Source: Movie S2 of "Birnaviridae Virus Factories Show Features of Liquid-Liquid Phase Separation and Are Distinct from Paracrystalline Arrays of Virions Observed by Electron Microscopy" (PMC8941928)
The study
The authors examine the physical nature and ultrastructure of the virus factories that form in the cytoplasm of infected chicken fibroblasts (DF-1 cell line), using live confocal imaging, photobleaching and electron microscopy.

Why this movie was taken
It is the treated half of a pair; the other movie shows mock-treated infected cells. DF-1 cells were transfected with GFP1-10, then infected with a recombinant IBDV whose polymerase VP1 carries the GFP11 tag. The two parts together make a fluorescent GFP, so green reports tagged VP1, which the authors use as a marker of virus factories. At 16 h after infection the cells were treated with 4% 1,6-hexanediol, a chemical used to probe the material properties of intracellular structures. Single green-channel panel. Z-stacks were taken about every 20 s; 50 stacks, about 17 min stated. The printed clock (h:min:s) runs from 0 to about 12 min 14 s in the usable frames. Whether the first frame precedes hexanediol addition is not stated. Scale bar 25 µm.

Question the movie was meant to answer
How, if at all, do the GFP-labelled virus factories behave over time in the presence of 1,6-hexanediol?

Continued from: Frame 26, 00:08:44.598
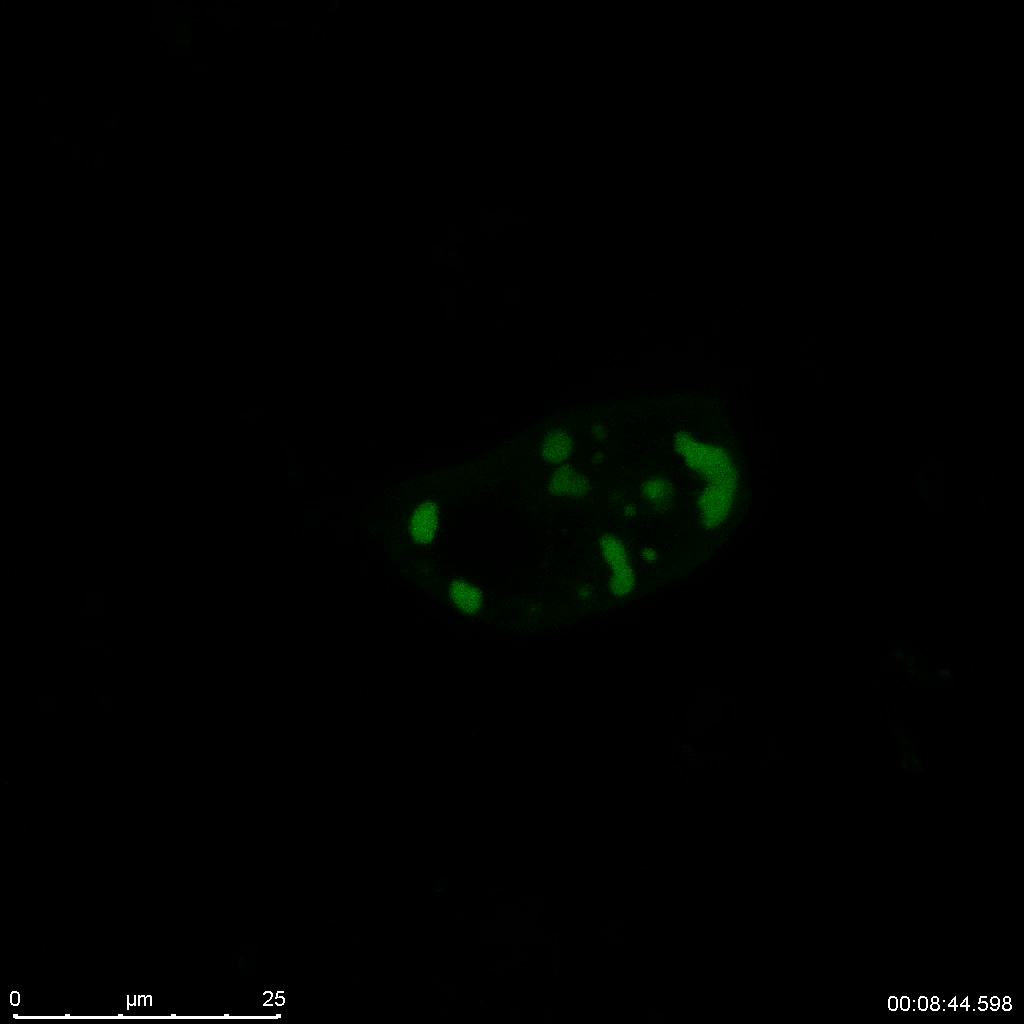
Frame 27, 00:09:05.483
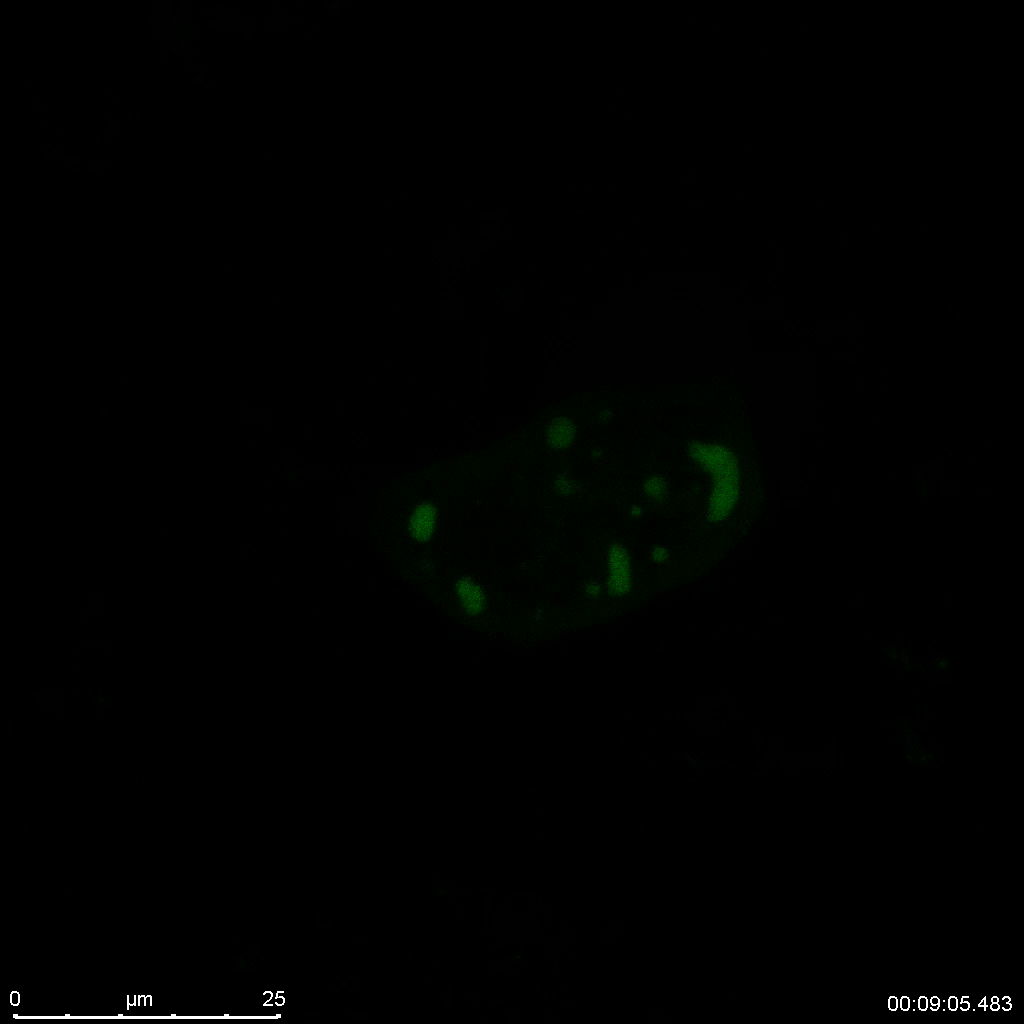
VP1 signal now drops sharply in all the large factories, and VP1 appears in two places it was absent from. Within about 20 s the factories dim by about 35-40%. A faint smooth cloud spreads about 10 µm beyond the upper margin and broad end, outside the cell's still sharp edge, and the presumed nucleus, until now dark, more than doubles in signal. The cloud is most simply VP1 escaping through a local breach in the plasma membrane, although a thin, out-of-focus bleb could look similar. Filling of the nucleus suggests that its exclusion of VP1 is failing; hexanediol is known to disrupt the contacts between nuclear pore proteins (PMC7898662).

The cell goes on swelling or flattening more slowly, its outline gaining about another tenth at the broad end and along the upper and lower margins, while the narrow-end factories barely move. The factories are still discrete, and none rounds up into a sphere: the rod shortens and straightens, the broad-end factory thins, and the triangular body shrinks to a faint remnant.

Such a drop is too abrupt for the slow fading seen earlier, and material lying outside the cell keeps its brightness, so a change of focus or detection is unlikely to explain it. The cytoplasmic pool does not rise this time, as expected if VP1 leaving the factories is now diluted, enters the nucleus and leaks from the cell.

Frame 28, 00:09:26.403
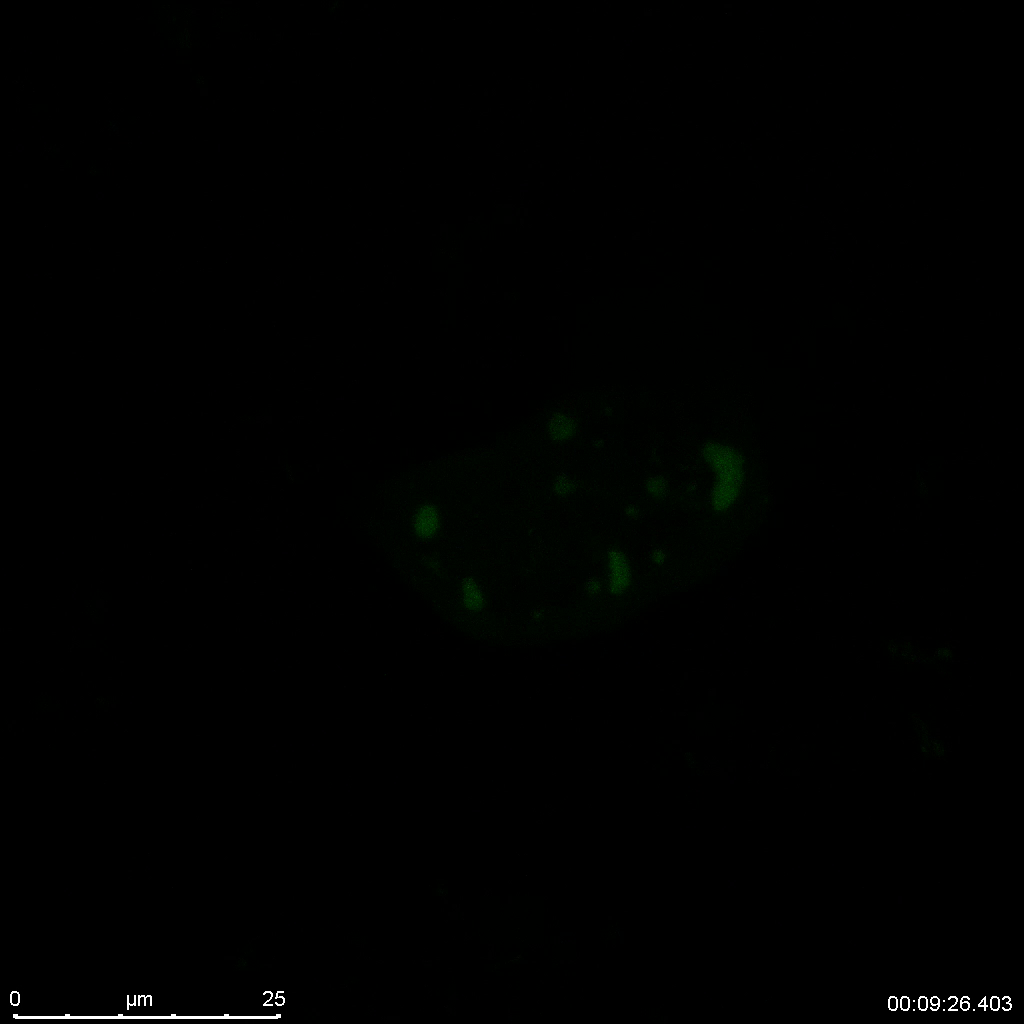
The factories lose more VP1 signal, another third or more, while staying in place as discrete bodies, and the cell's swelling or flattening slows sharply. The broad-end and upper-margin factories move outward by only about 0.6 µm, and the narrow-end pair hardly moves. The rod shortens slightly but stays elongated, the broad-end factory keeps its bend, and no bodies fuse.

VP1 leaking through a damaged membrane now has direct support. The cloud outside the upper margin persists, and beside it the cytoplasm thins and the cell's edge, sharp 20 s ago, is lost, as if that stretch of membrane had opened. The lower margin stays well defined. The nucleus goes on filling while the cytoplasm fades, until the two are about equally bright, so nuclear exclusion of VP1 has gone.

Material lying outside the cell does not dim, so a field-wide focus shift explains little. Hydration of the factories or loss of GFP fluorescence in a dying cell may add to the fading, but neither would put signal outside the cell or in the nucleus. Even as VP1 escapes, enough remains to preserve the larger factories' shapes, which fits loss over a minute or so better than instant collapse.

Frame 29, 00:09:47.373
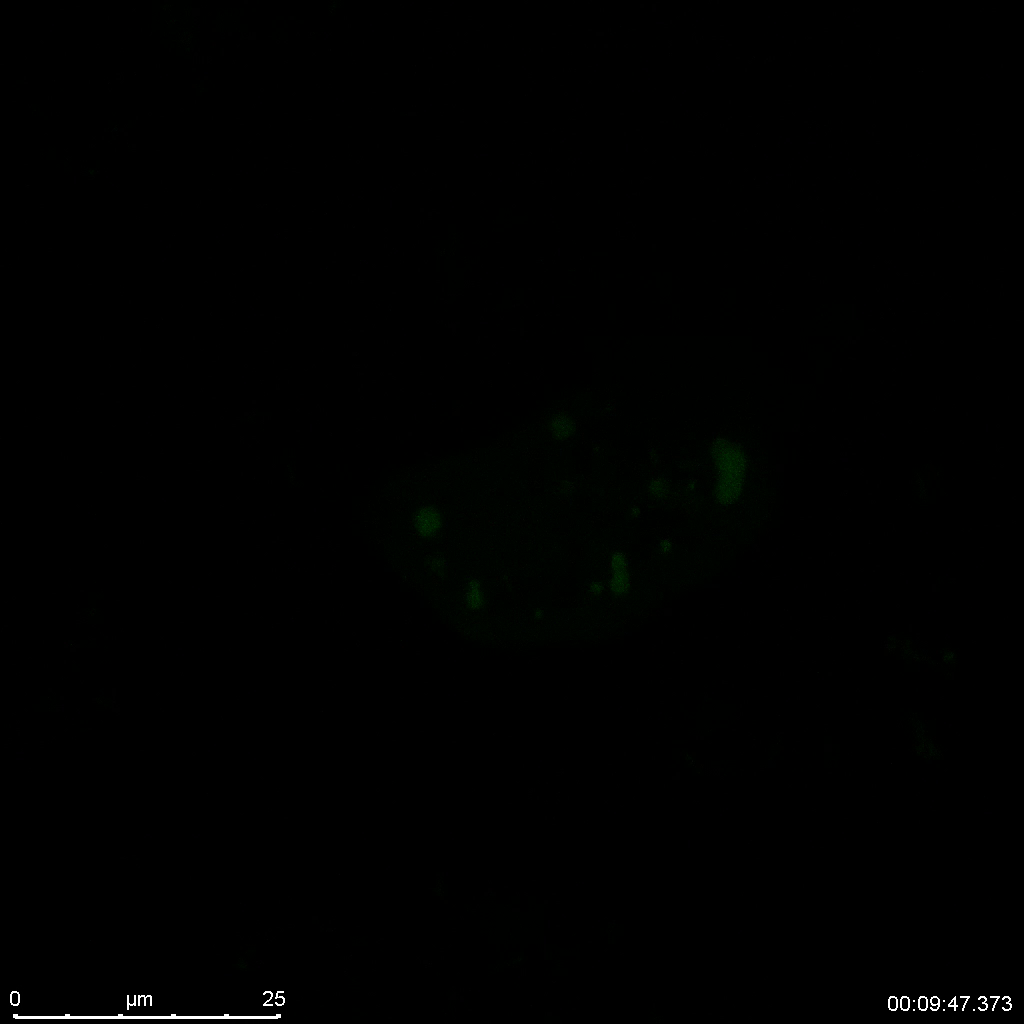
The swelling or flattening has nearly stopped, but the factories lose about another third of their VP1 signal. The narrow-end pair, the rod and the upper-margin factory barely move. Only the broad-end factory and a small body near it shift, by about 0.5 and 1.2 µm. Loss of signal therefore no longer tracks expansion.

The larger factories remain discrete, and the rod and broad-end factory stay elongated, while a central body fades almost completely and the lower narrow-end body thins. Dissolution is therefore still incomplete.

The diffuse VP1 pool falls too, by about a quarter, so the cell is emptying and not merely redistributing VP1. The pool keeps a clear margin over most of the cell but is thinnest at the upper side of the broad end, where the cloud outside has faded by about half, as VP1 leaking into the medium would on dispersing. The presumed nucleus is no darker than the cytoplasm, which fits lost nuclear exclusion. Material outside the cell dims only slightly, within its usual variation, so a focus or detection change is a weak alternative.

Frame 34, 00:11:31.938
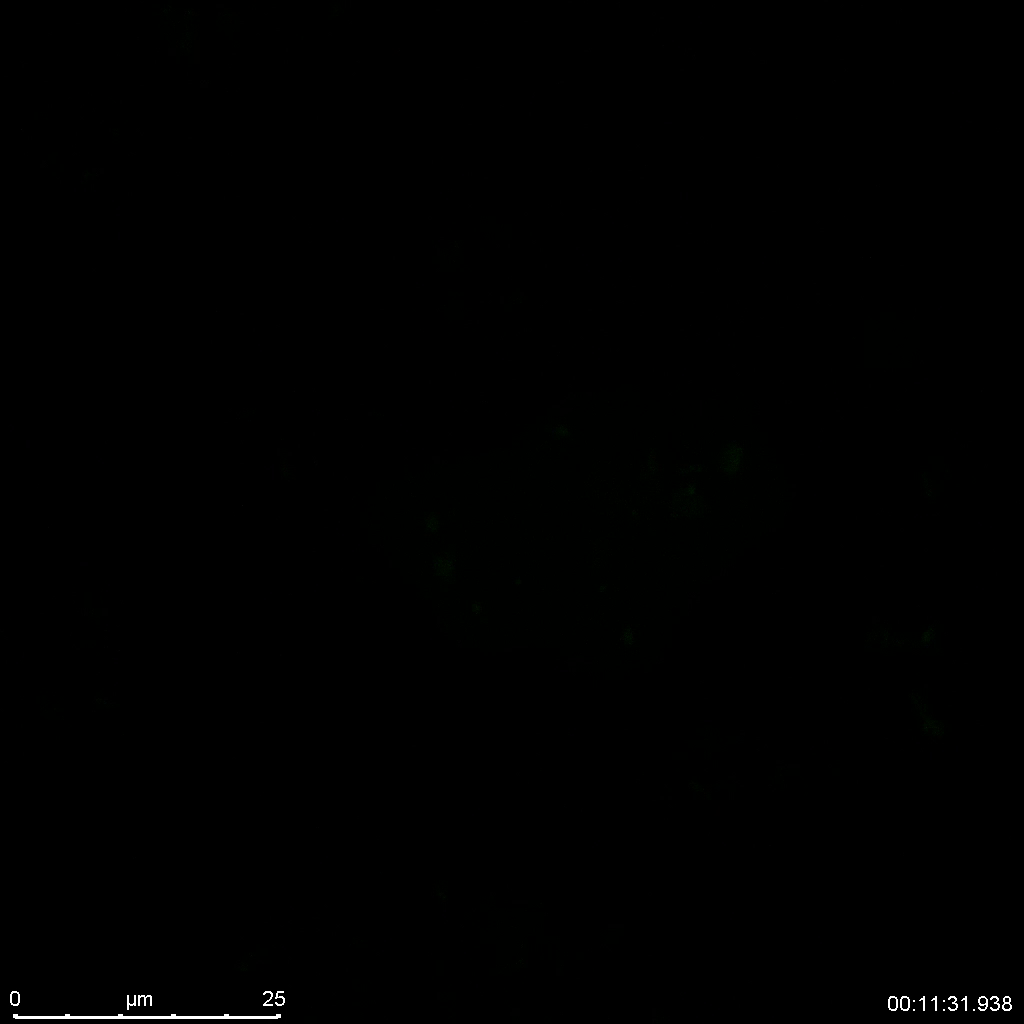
The cell is now losing VP1 signal almost everywhere. Over 105 s the large factories fade progressively to small, faint remnants, and the diffuse pool falls to near the detection limit. Material outside the cell stays about as visible, so a focus or detection change explains this poorly. Because the pool falls alongside the factories, VP1 is not simply dissolving into an intact cytoplasm. Continued leakage through a damaged membrane fits best: the cloud beside the upper margin has dispersed by about 10:08, perhaps because little VP1 is left to escape or it spreads too thinly to detect. Loss of GFP fluorescence in a dying cell may add to it.

The factories do not burst or fuse. The broad-end factory and the rod end as compact spots, partly because their dim edges drop below detection. A small narrow-end body and a hazy patch near the broad end persist, so loss is uneven, or some of that signal is autofluorescence.

The lower margin bulges locally, and the rod moves about 6 µm outward with it, mostly between 10:29 and 11:11, while most other bodies barely move. This resembles local membrane bulging more than renewed whole-cell swelling.

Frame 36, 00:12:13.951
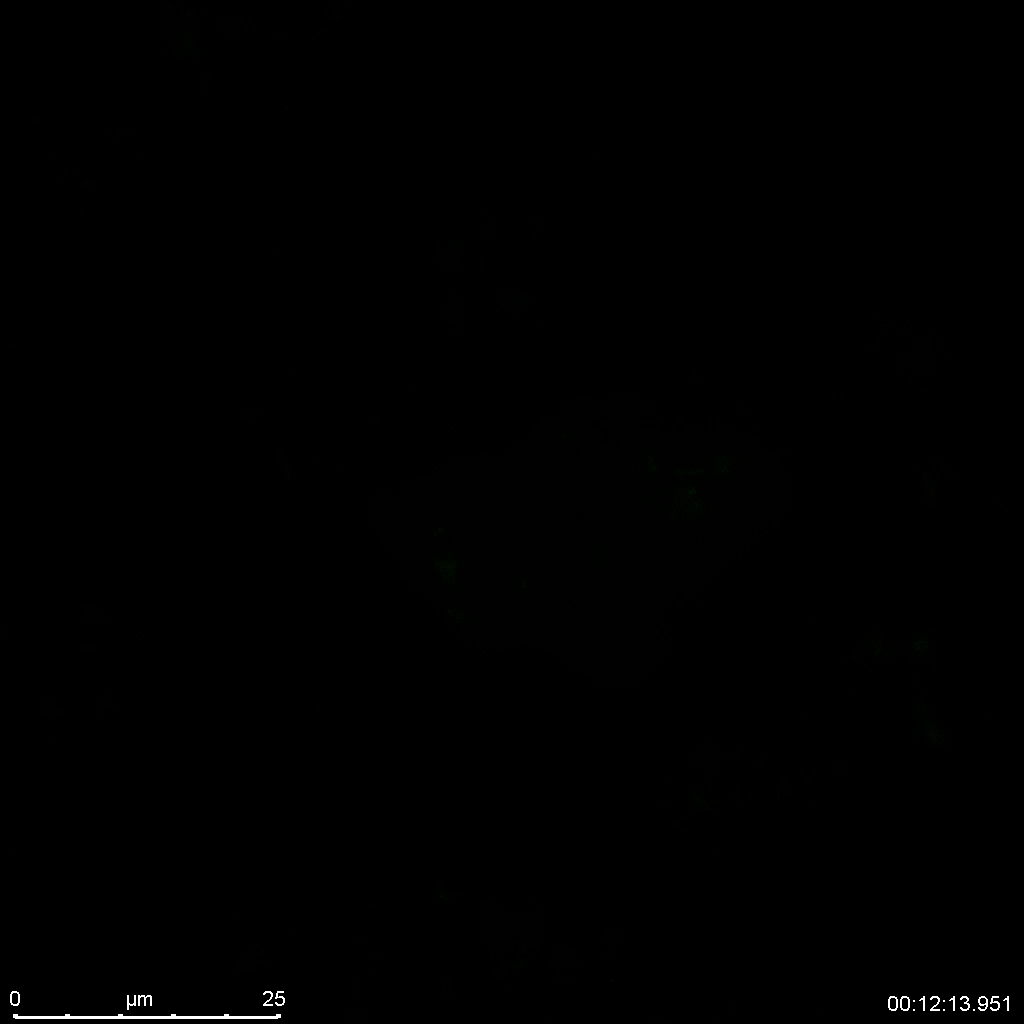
The remaining factories keep disappearing. The rod remnant at the bulging lower margin moves about 2-3 µm outward and appears as two touching spots, then is undetectable about 20 s later. It may have broken up, or two parts of it may have shifted in the optical section. The upper-margin factory almost vanishes and the broad-end factory dims and shrinks, yet the cytoplasmic pool does not brighten.

A narrow-end body and the hazy patch near the broad end barely change, like the material outside the cell. Some of this residue may therefore be autofluorescence rather than VP1.

By 12 min, nearly all concentrated VP1 signal is lost. The mock-treated cell at the same time still has its factories in place, with shapes kept and brightness down only about a third, and its nucleus still dark, so neither bleaching nor the infection itself explains this loss. Dissolution of the factories with VP1 leaking from a damaged cell fits the sequence. Some material could remain in place but dark if GFP is lost in the dying cell.

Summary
IBDV virus factories in one chicken fibroblast concentrate the viral polymerase VP1, probably with RNA and other replication proteins, over a faint cytoplasmic pool. At clock zero about twenty rounded, lobed or chain-like factories are present. For the first 8 min the large ones keep their shapes while all fade together by about half, several small ones disappear, and the cell shortens by about 4 µm and draws in its thin processes, slowing after 5 min. Between about 8:03 and 9:05 the cell abruptly widens, probably by swelling or flattening, and carries the factories apart. At 8:44 the factories lose VP1 while the diffuse pool gains. By 9:05 all large factories dim sharply, the presumed nucleus begins to fill, and a faint cloud of signal appears outside the upper margin near the broad end, fading away by about 10:08. The lower margin bulges between about 10:29 and 11:11. By 12:14 almost no concentrated signal remains and the diffuse pool is near the detection limit; neither recovers by 17 min. Hexanediol, by weakening hydrophobic contacts and damaging membranes, could produce both factory loss and cell swelling, but the movie does not fully separate these effects.

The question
The labelled factories persist at first, then disappear: they remain at 3:30 and 8:24, are much dimmer and smaller at 9:26, and are nearly gone at 12:14. In the mock-treated cell the factories keep their shapes to 17 min, the nucleus stays dark, the cell keeps its processes, and brightness falls only about 27% by 8 min and 44% by 17 min. The late loss is therefore not bleaching or infection alone. Once loss begins, summed factory signal falls by about 85% in 84 s, close to the 90 s after treatment given for these factories elsewhere (PMC10218678). Hexanediol may have reached the cell only around 8 min, or an earlier exposure may have acted late; the early contraction, not seen in the mock cell, favours some earlier effect, but the time of addition is unknown. Partial recovery of lost VP1 in the pool at 8:44 supports dissolution. Afterwards the cell empties, so leakage and dissolution are mixed. There is one cell per condition.

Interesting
1. The cell expands before the sharp VP1 loss (8:24 to 9:05). Membrane failure might admit water or more hexanediol and trigger factory loss. Swelling or permeabilisation alone may suffice: other condensates, made by MxA, disassemble within 1-2 min in very dilute medium and also when the membrane is punctured (PMC9655878). The order is fairly certain, the cause is not. A membrane-impermeant dye, a free cytosolic red protein and osmotic swelling without hexanediol would test it.

2. A faint cloud beside the broad end, with the cell edge lost next to it at 9:26, suggests that VP1 leaves through a local breach. I am fairly confident that the cloud is real and lies outside the original outline, less so that it is free VP1 and not a bleb. Measuring VP1 in the medium, staining fixed cells for VP1 and VP3, and washing out hexanediol would help.

3. The presumed nucleus, dark until 8:44, fills by 9:26 to match the cytoplasm. Nuclear exclusion of VP1 probably fails, perhaps because hexanediol disrupts contacts between nuclear pore proteins (PMC7898662) or because the nuclear envelope is damaged. Cytoplasm above or below the nucleus may contribute. A nuclear-envelope marker and a separate nuclear-import reporter, viewed in full z-stacks, would test it.

